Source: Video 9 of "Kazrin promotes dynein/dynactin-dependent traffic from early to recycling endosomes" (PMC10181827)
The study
The authors make mouse embryonic fibroblasts (MEFs) that lack kazrin, a widely expressed vertebrate protein, and test whether and how it takes part in the traffic of internalized material through endosomes.

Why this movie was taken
It shows the wild-type cells, the reference for knockout cells filmed the same way. Living MEFs were starved of serum, loaded with Texas Red-transferrin (TxR-Tfn) at 16 °C so that the cargo builds up in early endosomes, rinsed, and filmed immediately after the shift to 37 °C in medium with unlabelled transferrin. The only signal is TxR-Tfn, shown as white on black; it marks the loaded endosomes. The four panels side by side are four magnified fields of wild-type cells, each 12.8 × 12.5 µm. Each frame is a maximum intensity projection of a spinning disk confocal Z-stack, background-subtracted, registered and lightly smoothed. Stacks were taken every 3 s for about 1.5 min. No clock or scale bar is visible in the frames seen, and the position of the nucleus or cell edge is not marked.

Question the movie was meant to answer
How do transferrin-loaded endosomes behave over time in wild-type cells?

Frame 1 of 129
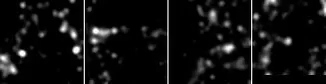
These fibroblasts take up iron-loaded transferrin on its receptor, mainly through clathrin-coated pits, and deliver it to early endosomes. From other work, the mild acidity there strips off the iron, while the transferrin stays on its receptor and returns to the surface, either directly or through recycling endosomes near the nucleus. Early endosomes normally fuse with one another, extend tubules that sort cargo for recycling, and move along microtubules on dynein and kinesins. Holding cells at 16 °C lets cargo enter but slows its onward transport, so TxR-Tfn collects in early endosomes. Warming releases that block, and the unlabelled transferrin competes against fresh uptake of the label, so the movie follows a cohort already inside. The wild-type cells set the normal pattern of motion, fusion and sorting against which loss of kazrin will be judged.

At the start, the cargo is still spread over many separate endosomes. They carry very unequal loads: a few intense ones lie among many faint puncta, and some form clumps or elongated bodies. In the second field, dimmer signal bridges two bright endosomes, possibly a tubule or a tethered group, although a depth projection can also make separate endosomes appear joined. One frame cannot show movement or fusion.

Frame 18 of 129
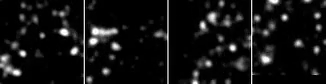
These endosomes are moving and making contacts within the first seconds at 37 °C, though unevenly; nothing here was filmed at 16 °C, so the effect of warming itself is not shown. In the fourth field, the bright endosome with a faint tail more than doubles its signal in 3 s and puts out an extension on another side, and then two elongated carriers lie apart where it had been. Because its load jumped just before the split, a second endosome had probably arrived, and the two may simply have met and parted, perhaps exchanging cargo; fission of one body is less likely. Afterwards one carrier takes two steps of about 2 µm the same way, too directed for diffusion and fitting microtubule transport, while the other rounds up and stays put.

Other endosomes probably merge. In the first field, two neighbours touch, part, touch again and end as one bright body, a good fusion candidate. In the second, a brighter endosome appears where faint puncta lay, perhaps by coalescence or arrival. The bridged pair there stays joined, favouring a stable tubule or tethered group over chance overlap. Several other endosomes barely move, probably anchored or held by balanced motors.

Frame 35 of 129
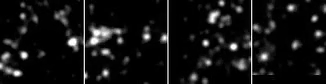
These endosomes keep both joining and dividing, and the clearest joining yet is in the first field. A faint strand lying between two heavily loaded endosomes becomes continuous with the lower one, then breaks up and shortens to a bud as the upper one stretches toward it; which membrane it came from is unclear. The two close a gap of roughly 3 µm within 6 s into one bright body with a small bud left on it, holding most of their combined signal. This looks like homotypic fusion, probably drawn together by motors and completed by tethers and SNAREs, although close docking would look the same until the body is followed further.

In the second field, a bright endosome stretches, dims and gives rise to two separate pieces that share its load, as fission of a sorting tubule would. Nearby, the bridged pair loosens: its far end dims and the endosome below draws in, leaving a branched cluster. That weakens my earlier reading of a stable tubule and favours a remodelling tethered group. In the third field, a bright endosome runs about 2.6 µm almost straight in 9 s, then halts with about half its signal, a burst that fits microtubule transport with some cargo shed or lost from view. Several others barely move.

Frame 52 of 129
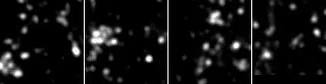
Loaded endosomes keep coming together here, probably by motor transport, and some of those meetings last. In the first field, the body formed by the earlier convergence absorbs its bud and then travels about 1.4 µm as one unit, drawn out with a dim tail behind it. Moving as one strengthens the case for fusion over docking.

In the second field, a bright endosome runs about 5 µm almost straight to the branched cluster in about 12 s and stops at its edge, leaving faint puncta behind. Such a run fits microtubule transport, with tethers probably capturing it on arrival. Within the cluster, two bright endosomes press together, look like one, then resolve again into separate lobes, so contact there does not commit them to fusion. Another bright endosome appears below the runner's starting point, its origin not captured.

In the fourth field, the central endosome dims as it stretches into a slender, irregular body, and a neighbour gains a faint extension, probably sorting tubules drawn out by motors.

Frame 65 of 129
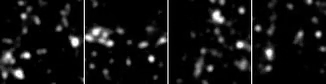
Contact is again proving reversible in these cells, and endosomes come off the second field's cluster as readily as they arrive. Heavily loaded endosomes there crowd into one intense mass. A bright carrier then appears about 3 µm away and moves roughly 2.5 µm farther, while the mass thins into a chain of smaller, dimmer lobes. The cluster's drop in signal is about the size of the carrier's load, so the carrier probably left it, perhaps with kinesin and dynein taking turns, but the gap between stacks hides the exit and I cannot tell whether it is the earlier runner. The capture I suggested may therefore have been only a brief stop.

By contrast, the first field's merged body pulls in its tail, backs up about 1.3 µm and rounds up as a single object, further favouring fusion. Nearby, a punctum comes away from a branched endosome. In the fourth field, a faint tail below the brightest endosome gives way to a separate punctum. A punctum sat in that place before the tail formed, so a passing link between neighbours is as likely as tubule fission. In the third, a bright endosome briefly puts out a bud and rounds up again, while a neighbour lengthens into a roughly 3 µm body.

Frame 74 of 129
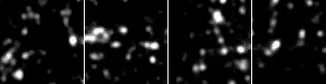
Detachment from the second field's cluster is now clearer: the bright lobe at its edge sits about 1 µm away with a dark gap between, while the remaining endosomes surround a dark centre. This group was lobed before, so a tethered ring is likelier than one large vacuole labelled at its membrane. Nearby, two elongated carriers meet end to end and remain in contact, which could be docking or early fusion.

In the fourth field, the brightest endosome stretches and advances about 1.5 µm, trailing a lobe. The punctum below is no longer distinct when the body stretches, so it may have been recaptured, weakening my fission reading. The third field's long body shortens against its neighbour, then two round endosomes appear, consistent with tubule retraction and separation.

In the first field, a faint bridge now reaches from the branched endosome to the merged body, probably a tubule pulled along a microtubule. Nearby puncta gather into a chain; neither contact yet shows fusion.

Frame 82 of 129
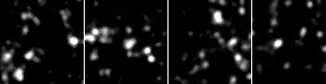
These endosomes show contact both failing and apparently succeeding within seconds. In the second field, the pair that met end to end has parted, so my possible early fusion was probably transient docking. A dimmer two-lobed carrier, probably its departing partner, and a bright endosome about 2.5 µm away then converge into one larger, brighter body. This is a good fusion candidate, with motors probably closing the gap, though tight docking would look the same so far. The other member of the old pair moves up against the bright endosome below. The ring in the cluster opens into separate lobes, which supports a tethered group over a vacuole.

In the first field, the faint bridge thins and breaks as the branched endosome's arm shortens, so that tubule contact produced no visible fusion. A lightly loaded endosome there nearly triples its signal in 3 s and gains two arms, probably as others arrive. In the third, two bright endosomes move about 1.3 and 2 µm in different directions; one elongates and the other settles against a dim body. The fourth field's brightest endosome loses its distinct trailing lobe, leaving a faint tail, perhaps by reabsorption or by drawing out into a tubule.

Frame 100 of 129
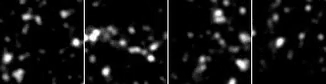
These endosomes now divide soon after joining. In the second field, the newly combined body stretches within seconds into a curved, branched tubule about 3 µm long, then resolves into a bright round endosome and a dimmer one. The continuous intermediate suggests fusion followed by fission, probably with motors pulling the ends apart, but docked endosomes sliding past each other remain possible; in either case the union did not last. The round daughter later dims while faint signal extends toward the cluster, perhaps cargo leaving in a thin tubule. The other lengthens and links with puncta near the neighbouring pair.

Elsewhere, two faint neighbours low in the second field draw into one compact endosome, whose signal more than doubles, so more cargo probably arrived. In the third, the endosome resting against a dim body presses in until the two cannot be told apart, which could be fusion or only tighter docking. Above them, the largest body stretches into two lobes, possibly early fission. In the first field, the endosome that had just brightened loses about two thirds of its signal in 6 s and breaks into dim puncta that hold little of it, so most of its cargo left unseen or passed out of the imaged depth. The fourth field's brightest endosome stays put as its tail fades.

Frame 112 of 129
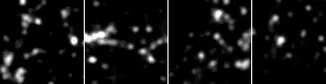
Tubulation and fission dominate this interval, with the clearest division so far low in the second field. The compact endosome formed there by the recent joining puts out a bud, stretches into a bright head with a dimmer tail, and splits unequally. The bright part ends about 3 µm from its starting point within 6 s, leaving a dim remnant 2 µm behind. The continuous head-and-tail body and the roughly preserved total signal favour true fission, probably with a motor pulling the head, although two endosomes that had only docked could also part this way. The head reaches the place of a faint punctum, which can no longer be told apart from it.

Nearby, the round daughter dims as a roughly 3 µm tubule appears along the cluster, supporting my guess that its cargo was leaving that way. Its former partner breaks in two, and one half moves to the lower member of the neighbouring pair, while the upper member draws out into a chain.

In the third field, the pair that had become indistinct draws apart into two lobes again, so that contact was docking or a very brief union. The largest body's second lobe becomes a beaded tail that stays attached, so fission is not complete, and a bright neighbour opens into dimmer lobes. The fourth field's brightest endosome remains anchored.

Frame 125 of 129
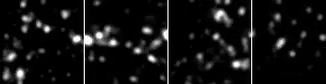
These endosomes now repackage extended membrane into compact bodies while still dividing. In the second field, the cluster's bright chain breaks and its inner mass leans onto the tubule below; that mass then resolves into a round endosome and a second bright one about 2 µm away, with only a dim remnant of the tubule between. The cargo was probably drawn to the tubule's end or carried there, so the tubule I took as an exit may instead pass cargo between neighbours. The fast-moving head is gone by the next stack, leaving faint puncta; where it went was not captured. Above, two dim endosomes join into one brighter body, a good fusion candidate.

In the first field, a bright carrier leaves a three-lobed endosome and runs over 3 µm to the side of a neighbour, fitting fission and motor transport. The third field's lower pair rounds into one and parts again, while its largest body's beaded tail thickens and shortens. In the fourth, a tailed endosome separates into two. That field now holds under half of its early signal, with few faint endosomes left; carriers moving out of view, recycling or loss of focus could each explain it.

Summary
Wild-type fibroblasts hold transferrin in early endosomes that appear to exchange membrane by joining, tubulating and dividing, probably while motors pull them along microtubules. Times are estimated from frame number over about 90 s, which hold 30 separate stacks.

At the start, TxR-Tfn is spread over many unequal endosomes. By about 12 s (frame 18) some take directed steps of about 2 µm while neighbours barely move. Around 24 s (frame 35), two heavily loaded endosomes in the first field converge; the product keeps most of their signal and later moves out, back and rounds up as one body, favouring fusion. Between 36 and 57 s (frames 52–82), endosomes join and leave the second field's cluster, and several contacts fail. From about 57 to 78 s (frames 82–112), apparent unions are followed within seconds by stretching and splitting. By about 87 s (frame 125), some extended membrane has become compact while other endosomes still divide. Net growth is not obvious: local concentration is offset by fission. Total signal stays level in the first and third fields, nearly doubles in the second and falls by more than half in the fourth.

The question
The movie answers this partly. It clearly shows that loaded wild-type endosomes are dynamic: they move in bursts, meet, form larger bodies, extend tubules and divide, alongside nearly stationary ones. This mixture of rests and runs is known for Rab5-labelled early endosomes in other cells, where long inward runs depend on dynein (PMC3167862). Frames 18–65 show the best fusion candidate, 65–82 reversible contacts, 82–100 joining then splitting, and 100–112 the clearest fission, whose pieces together keep roughly the parent's signal.

Fusion itself remains inferred, because one cargo label, depth projection and 3 s sampling cannot fully separate it from docking. Some endosomes gain or lose more than half their signal in a few seconds with no visible partner, so arrivals and departures are also missed. The uneven field totals cannot be read as recycling, because small windows gain and lose carriers and the knockout windows filmed the same way drift as well. Event rates and endosome growth were not measured, and direction relative to the nucleus is unknown. Four small fields set a qualitative reference; kazrin's role requires the knockout cells.

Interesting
1. Unions are often brief (second field, frames 82–100; third field's lower pair, frames 100–125). Early endosomes may exchange cargo by transient fusion rather than steadily enlarging. Kiss-and-run contacts lasting seconds, with cargo transfer, are described between Rab5 vesicles and sorting endosomes in worm and mammalian cells (PMC9359993). Confidence is moderate that contacts are brief, low that contents mix. Two separately labelled cargo pools, filmed faster, would test mixing.

2. Fission can be unequal: a bright head runs off, leaving a dim remnant (second field, frames 100–112). Cargo may concentrate in one domain before the neck is cut. Confidence is moderate for fission, low for sorting. Imaging transferrin with a fluid-phase marker and a retromer or sorting-nexin label, then inhibiting dynein or actin, would test this.

3. The second field's cluster persists while its members come and go, and a tubule seems to link neighbours (frames 1–125). It may be a tethered exchange hub, perhaps at a microtubule crossing. Confidence is moderate that it is a group, low that it exchanges cargo. Photoactivating cargo in one member, correlative electron microscopy, and EEA1 depletion with labelled microtubules would test this.

